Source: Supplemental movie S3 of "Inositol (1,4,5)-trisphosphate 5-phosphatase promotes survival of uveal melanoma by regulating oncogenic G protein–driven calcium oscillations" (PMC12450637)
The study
Most uveal melanomas carry mutations that keep the G protein subunits GNAQ or GNA11 constantly active. This drives production of IP3, which releases calcium from internal stores. The authors study INPP5A and measure calcium in single living cells of uveal melanoma lines with different driver mutations, in patient tumour cells, and under drug treatments.

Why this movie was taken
It is the recording of MP46, a human patient-xenograft-derived uveal melanoma line with GNAQ-Q209L, with no inhibitor named in its legend. Other movies show another GNA11-mutant line, a BRAF-mutant line, a GNAQ/11 inhibitor and calcium-free medium. Cells on fibronectin-coated glass were loaded with Oregon Green 488-BAPTA-1 AM, a dye that brightens when it binds calcium (grey levels). Single panel, 10X objective, room temperature. Methods give one image every 10 s; the file repeats some frames, and no clock or scale bar is visible in the first and last frames.

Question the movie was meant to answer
Does cytoplasmic calcium in individual cells change over time or stay steady, and how do cells compare?

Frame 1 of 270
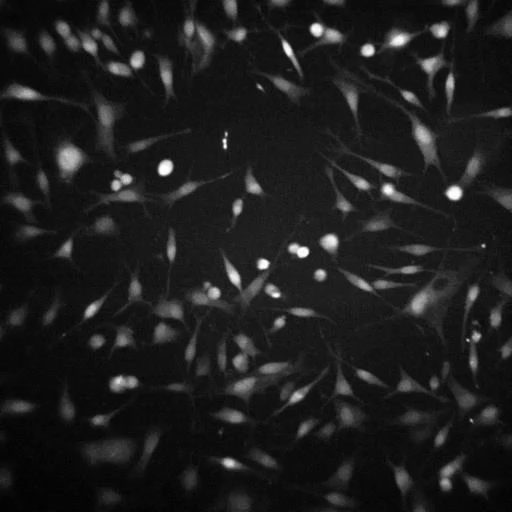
These MP46 uveal melanoma cells carry GNAQ-Q209L, a G protein subunit that hydrolyses GTP poorly and so keeps signalling without a receptor ligand. Active GNAQ drives phospholipase C-β to split the membrane lipid PIP2 into diacylglycerol and IP3, and IP3 opens receptor channels on the ER that release calcium. In cells generally, SERCA pumps refill the ER, plasma membrane pumps expel calcium, and store-operated entry replaces what is lost. INPP5A removes a phosphate from IP3, limiting the signal. Because IP3 receptors are promoted and then inhibited by cytosolic calcium, sustained IP3 can produce either repeated spikes or a steady plateau; the recording, with no inhibitor named, asks which these cells show.

Most cells have attached and spread on fibronectin as spindles or triangles with long, thin processes, and most are moderately bright, so the dye has loaded across the population. Scattered rounded cells are much brighter. They could have high calcium, perhaps because they are dying, but a round cell also packs more dye into the light path, and Oregon Green BAPTA-1 is not ratiometric. Brightness differences between cells therefore cannot yet rank their calcium; changes within each cell over time will be the better evidence.

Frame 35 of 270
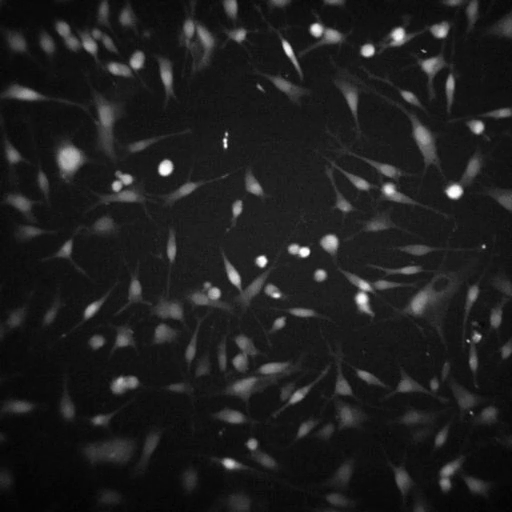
The attached MP46 cells hold their calcium signal nearly constant over this interval. Spindle and triangular cells keep much the same dye brightness from one image to the next, apart from a slow fade of about a tenth that nearly all share and that probably reflects bleaching or dye loss. None gives a clear flash and no wave passes between neighbours. This fits a balance in which any IP3-driven release and calcium entry are matched by SERCA and plasma membrane pumps. It does not show whether that steady level is high or low, and a spike shorter than the 10 s sampling could be missed.

The conspicuous new bright bodies are not calcium spikes. Three appear where no cell was visible before, at upper right, beside a spindle in the centre-right cluster and near the bottom. At least the first two arrive as broad out-of-focus glows that sharpen over a few images, so these are loose cells settling from the medium. All then stay. The one beside the spindle changes outline while remaining bright, so it may be adhering or may be a damaged cell.

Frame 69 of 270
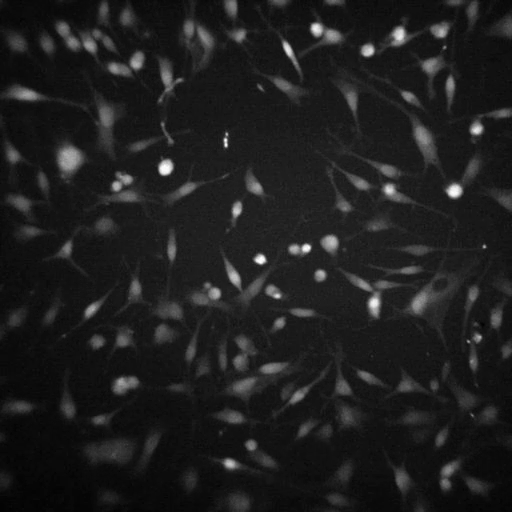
The first MP46 cells begin to release calcium in this interval, while most still hold a steady signal. About ten attached cells pulse once. The clearest are the cell pressed against small rounded cells left of centre, which about doubles its Oregon Green BAPTA-1 signal and recovers within about half a minute, and the large, well-spread cell right of centre. The large cell rises by about three-quarters across its body in two or three images, stays up for about a minute and is close to its starting level by the current frame. These two start within seconds of each other but lie far apart, and most cells around each stay steady, which argues against a lamp fluctuation and a spreading wave. Only one small spindle below the large cell's foot brightens briefly at the same time. These cells probably release ER calcium through IP3 receptors, which pumps then clear, though calcium entry could look similar. One pulse each does not establish oscillation.

The bright body by the centre-right spindle shifts about one cell width early on, then settles against the meeting point of two spindles, still bright. That fits a loosely attached cell moving. The curved strands that appear abruptly at upper left are probably drifting debris.

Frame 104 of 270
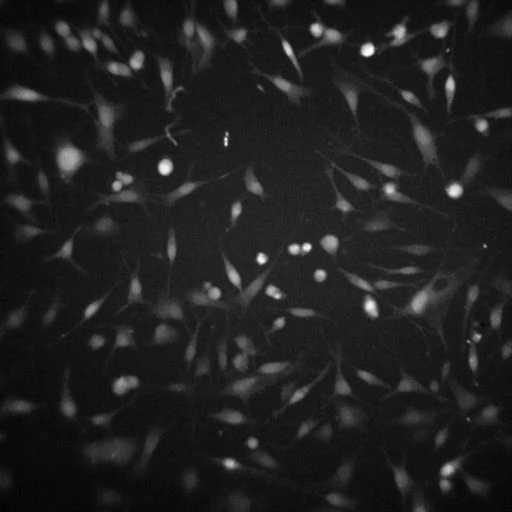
Calcium pulses are spreading through the MP46 population as more cells begin to fire: about a fifth of the measured cells start a pulse in this interval. A polygonal cell in the lower-centre cluster brightens strongly across its body, partly dims, brightens again, then returns to near its starting level. A spindle cell near the bottom edge rises as that second peak appears, stays up after the polygonal cell has fallen, then recovers. The cell pressed against small rounded cells left of centre fires a second time. Later, the large spread cell right of centre brightens again and is still raised, so both are now repeat responders, and a slender spindle at upper right rises too. A very bright rounded cell at upper right also jumps up just before the end.

Many adjacent cells stay steady, which argues against illumination changes or a wave passing between cells. Several cells on the right side start within about 40 s of each other without touching, which may be chance. Such pulses fit constant GNAQ-driven IP3 production: IP3 receptors probably open, are then inhibited by the calcium they release, and reopen after pumps clear it. Calcium entry could also contribute. Because every cell is expected to carry the same driver, cell-to-cell differences probably reflect IP3 level, store filling or clearance.

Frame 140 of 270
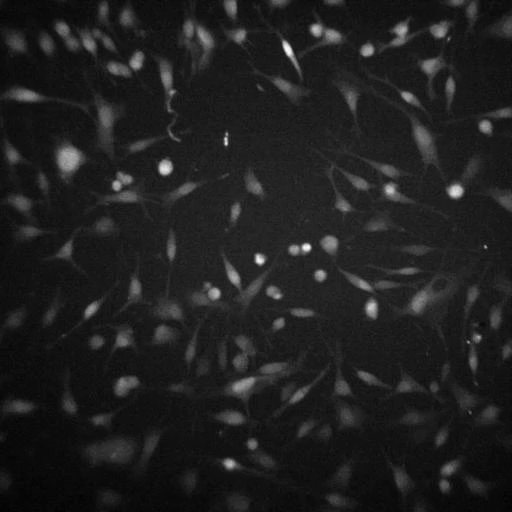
Calcium pulsing reaches its peak of recruitment here: nearly half of the measured MP46 cells start a pulse in this interval, and just over half have now fired at least once. The large spread cell right of centre falls from its raised level, stays low for several images, then rises a third time and has partly declined. The polygonal lower-centre cell fires again and is still raised, and the bottom spindle flashes again and has just dropped back. Recovery followed by another rise in the same cell fits oscillation, with IP3 receptors probably regaining sensitivity as pumps clear calcium and refill the ER under continuing GNAQ-driven IP3 production.

Other cells fire out of step. A spindle beside the polygonal cell peaks mid-interval and recovers before the polygonal cell rises, the funnel-shaped cell at upper right pulses briefly, and a top-centre spindle is brightening now. The slender upper-right spindle has recovered. This asynchrony suggests each cell sets its own timing.

The very bright rounded cell at upper right that had jumped up stays raised for about two minutes, then falls to below its earlier level. A rise followed by a fall is better explained by a long calcium pulse than by dye leakage alone. A small rounded cell at left likewise brightens and drops.

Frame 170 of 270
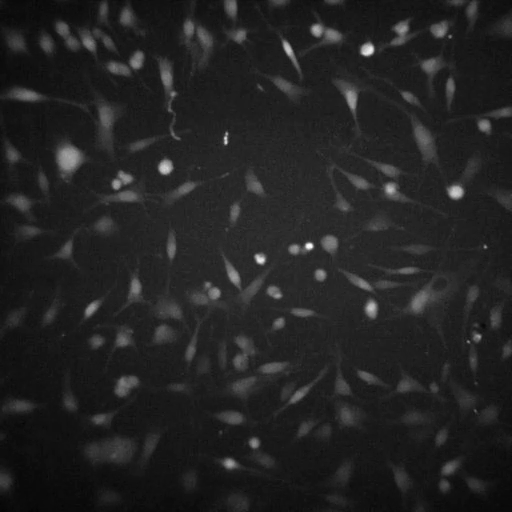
The large spread MP46 cell right of centre behaves like a calcium oscillator that is speeding up slightly. Its dye signal falls early, stays low through mid-interval and rises again near the end, its fourth rise, and the gaps between rises have shortened from about 5 min to about 3.5 min. Under constant GNAQ-driven IP3, the gap probably reflects how long the receptors stay inhibited and the ER takes to refill, and that recovery may be getting quicker.

The polygonal lower-centre cell recovers from its pulse and stays low. A spindle near the centre then rises a second time and decays more gradually, while the V-adjacent cell touching its tip stays steady, again arguing against a spreading wave. The slender upper-right spindle fires again and recovers. The funnel-shaped cell at upper right starts its second pulse and is still raised. About a third of the measured cells are active at some point here, so at any moment most attached cells are quiet even though over half have now fired.

The rounded upper-right cell brightens abruptly again late on and stays bright. Its second rise makes reversible calcium change likelier than dye leakage, though a focus or shape change could contribute.

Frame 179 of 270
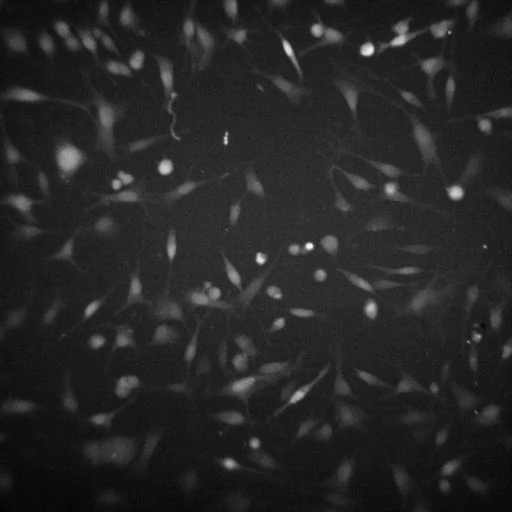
More MP46 cells release calcium in this interval, each starting at its own time. The polygonal lower-centre cell stays dim through most of it, then doubles its signal within one image at the end, its third pulse. The slender spindle to its right is also raised, having begun to brighten slightly earlier. The cell pressed against small rounded cells left of centre climbs over the last images for the fifth time, and a spindle at upper right flashes only at the end. Processes light up with the cell bodies in the brightest responders, so calcium probably rises throughout the cytosol; this is not new outgrowth.

Meanwhile the large spread cell and the funnel-shaped cell fall back, consistent with pumps clearing calcium as IP3 receptors close. Opposite changes in the same interval argue against a lamp or focus shift. The polygonal cell and its spindle neighbour rise within about 20 s of each other, which could be coincidence or local signalling, but their previous pulses were over a minute apart and in the same order, and other adjacent cells stay steady.

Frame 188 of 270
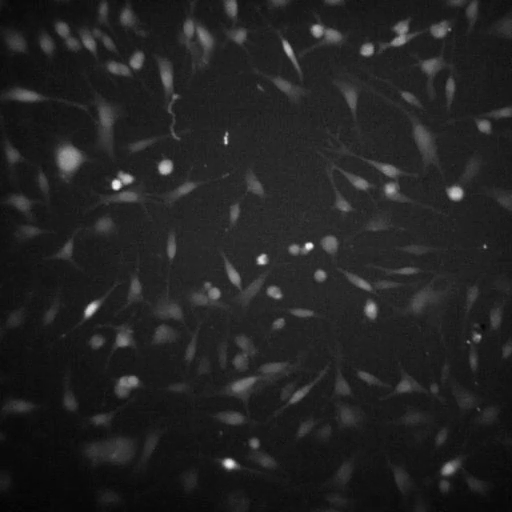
The MP46 cells keep firing without synchrony, and this interval shows clearance in some cells while others start. The cell pressed against small rounded cells left of centre and the slender spindle beside the polygonal cell both fade over several images, as expected when SERCA and plasma membrane pumps outpace release. The polygonal cell remains raised, so clearance timing differs even between neighbours that rose close together.

Meanwhile, the bottom spindle brightens early and stays up, its third pulse at intervals of roughly 5 min. A left spindle climbs over two or three images to its brightest at the end, and a lower-right spindle rises late, also for the third time.

The rounded upper-right cell ends its second long pulse, dropping by about a third between neighbouring images, while another rounded cell nearby brightens and partly falls. Two small rounded cells at left also rise. Repeated rises and falls in the same rounded cells weaken the dye-leakage explanation and suggest reversible calcium changes, although movement or focus could contribute in loosely attached cells.

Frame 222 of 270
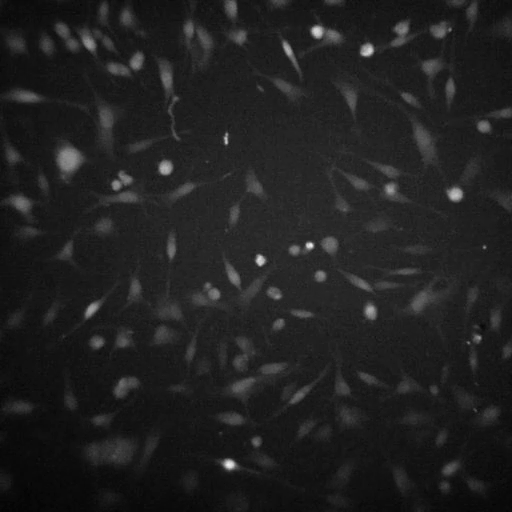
Repeat firing continues in many MP46 cells, each on its own timetable; nearly half of those measured have now pulsed more than once. The cell pressed against small rounded cells left of centre falls to a low level, brightens quickly mid-interval and decays over the next few images, its sixth pulse. The bottom spindle dims, stays lower, then flashes again at the end. The large spread cell right of centre fires twice, early and again late, only about 2.5 min apart, so its cycle keeps shortening. The polygonal lower-centre cell recovers, then fires again late and is still raised. This fits repeated IP3-receptor release under continuing GNAQ drive, with pumps clearing calcium between pulses.

The central spindle pulses modestly mid-interval, its third, while the cell touching its tip stays steady. The left spindle drops early and is rising again at the end; the lower-right cell recovers.

One small rounded cell at left drops back after a raised period of over a minute, its second, whereas two rounded upper-right cells brighten late, as each has before. Reversible calcium change is the likeliest reading for all three. Many attached cells remain steady.

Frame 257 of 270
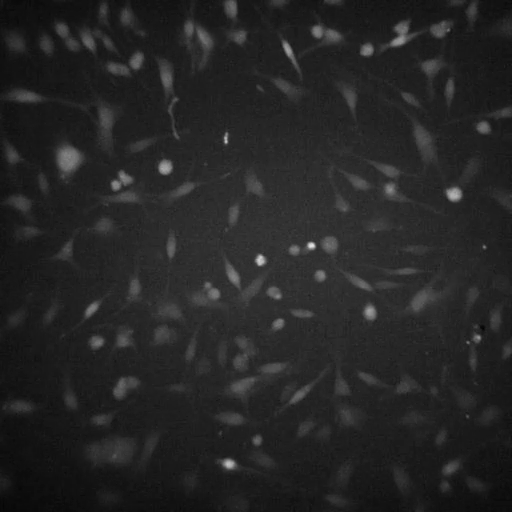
Several MP46 cells complete another release-and-clearance cycle, so calcium in these repeat responders oscillates rather than settling at a plateau. The bottom spindle drops quickly from its flash, stays low, flashes again late and is already falling. The cell pressed against small rounded cells left of centre gives its seventh pulse and clears it while the bottom spindle is still low. The large spread cell fires twice more, now about 2 min apart. The polygonal lower-centre cell first fades, then rises about half a minute before the bottom spindle and decays more slowly, probably because its pumps clear calcium less quickly or its release lasts longer. In their previous pulses too the polygonal cell led the bottom spindle, by under a minute, but they do not touch and the lag varies, so two similar periods could explain this without signalling between them.

The funnel-shaped cell pulses early to mid-interval, and an upper-right spindle brightens late and is still raised. Many attached cells stay steady.

Two rounded upper cells dim one after the other. The small rounded cell at left brightens for over a minute and recovers, its third such rise, which rules out simple dye loss.

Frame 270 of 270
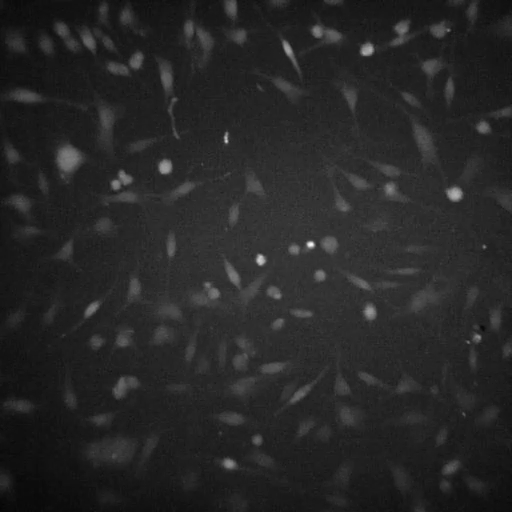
Many of the recently active MP46 cells are clearing calcium as the recording ends, but new pulses are still starting. The bottom spindle and polygonal lower-centre cell dim further, the large spread cell right of centre loses its raised signal, and the upper-right spindle that had brightened is back near its low level. Meanwhile the cell pressed against small rounded cells left of centre fires and clears its eighth pulse, and a few other cells start late ones. Opposite changes in different cells point to cell-specific release and recovery, probably IP3 receptors opening and pumps then outpacing them, rather than lamp or focus drift. The rounded upper-right cell brightens again late while one at lower left has dimmed, though movement or focus could contribute in such cells.

Across the movie, then, cytoplasmic calcium is not steady in most cells: about two-thirds of those measured pulse at least once and nearly half pulse repeatedly, on their own schedules, while about a third show no clear transient. Constant GNAQ-driven IP3 production is a plausible cause, but this recording alone cannot test it; comparison with GNAQ/11 inhibition and calcium-free medium helps separate that drive from calcium entry.

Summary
In MP46 cells, constantly active GNAQ-Q209L should drive phospholipase C-β to make IP3, which opens ER calcium channels; SERCA and plasma membrane pumps clear the calcium and INPP5A limits the IP3. GNAQ/11-mutant uveal melanoma cells are known to make high levels of IP3 [PMC10965444]. Oregon Green BAPTA-1 reports the resulting cytosolic level. The file shows two 10 s images in every three frames, so a frame is nominally 6.7 s and the movie about 30 min.

Attached cells held steady through frame 35. About ten pulsed by frame 69, and recruitment peaked between frames 90 and 135. Several then fired again and again: the large spread cell right of centre rose near frames 53, 98, 132, 164, 192, 216, 233 and 251, the cell pressed against small rounded cells eight times, and the bottom spindle near 86, 131, 181, 219 and 250. Typical pulses last about a minute and recur about every 4 to 5 min. At frame 270 many cells had recovered while a few were starting new pulses. Feedback of calcium on IP3 receptors, with ER refilling, probably sets these cycles, but IP3 and ER calcium were not measured.

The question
The movie answers that calcium in most individual MP46 cells changes: of about 150 measured, about two-thirds pulse at least once, nearly half repeatedly, and about a third show no clear transient. Frame 170 catches the funnel-shaped upper-right cell raised, and frame 222 the bottom spindle and a left spindle; all three are dimmer at 270. Nearby cells coincide no more often than chance, which argues against spreading waves.

Absolute calcium cannot be compared, because the dye is not ratiometric. Median cell signal falls to about 40% of its start by the end, probably through bleaching or dye loss, which could hide slow changes and late small pulses. Counted the same way, about 37% of cells pulse in the companion MP46 recording with the GNAQ/11 inhibitor, usually more weakly, about 20% in calcium-free medium with hardly any repeats, and about 11% in the BRAF-mutant line. That fits a part for both GNAQ drive and calcium entry, but each is a single recording.

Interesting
The attached cells were quiet for about 4 min before pulsing spread through the population. They may respond to illumination, cooling or handling. I am fairly sure of the delay but unsure of the cause. Varying light dose and pre-equilibration time would test this.

Cells keep different clocks: one near the top fires ten times about every 2.5 min, while the large spread cell's gaps shorten from about 5 to 2 min. INPP5A level, receptor abundance, store filling or dye loss (less calcium buffering) could set this. I am sure of the difference, not its source. Single-cell traces followed by INPP5A staining, or brief partial SERCA inhibition, would help.

In the central rounded pair, one cell shrinks steadily to about a third of its area by frame 170 while staying intensely bright; its partner brightens once near frame 95, then fades like other cells. This could be shrinkage during death or a focus change. I am fairly sure of the change, unsure of its meaning. A ratiometric dye with annexin V and a membrane-integrity dye would separate these.

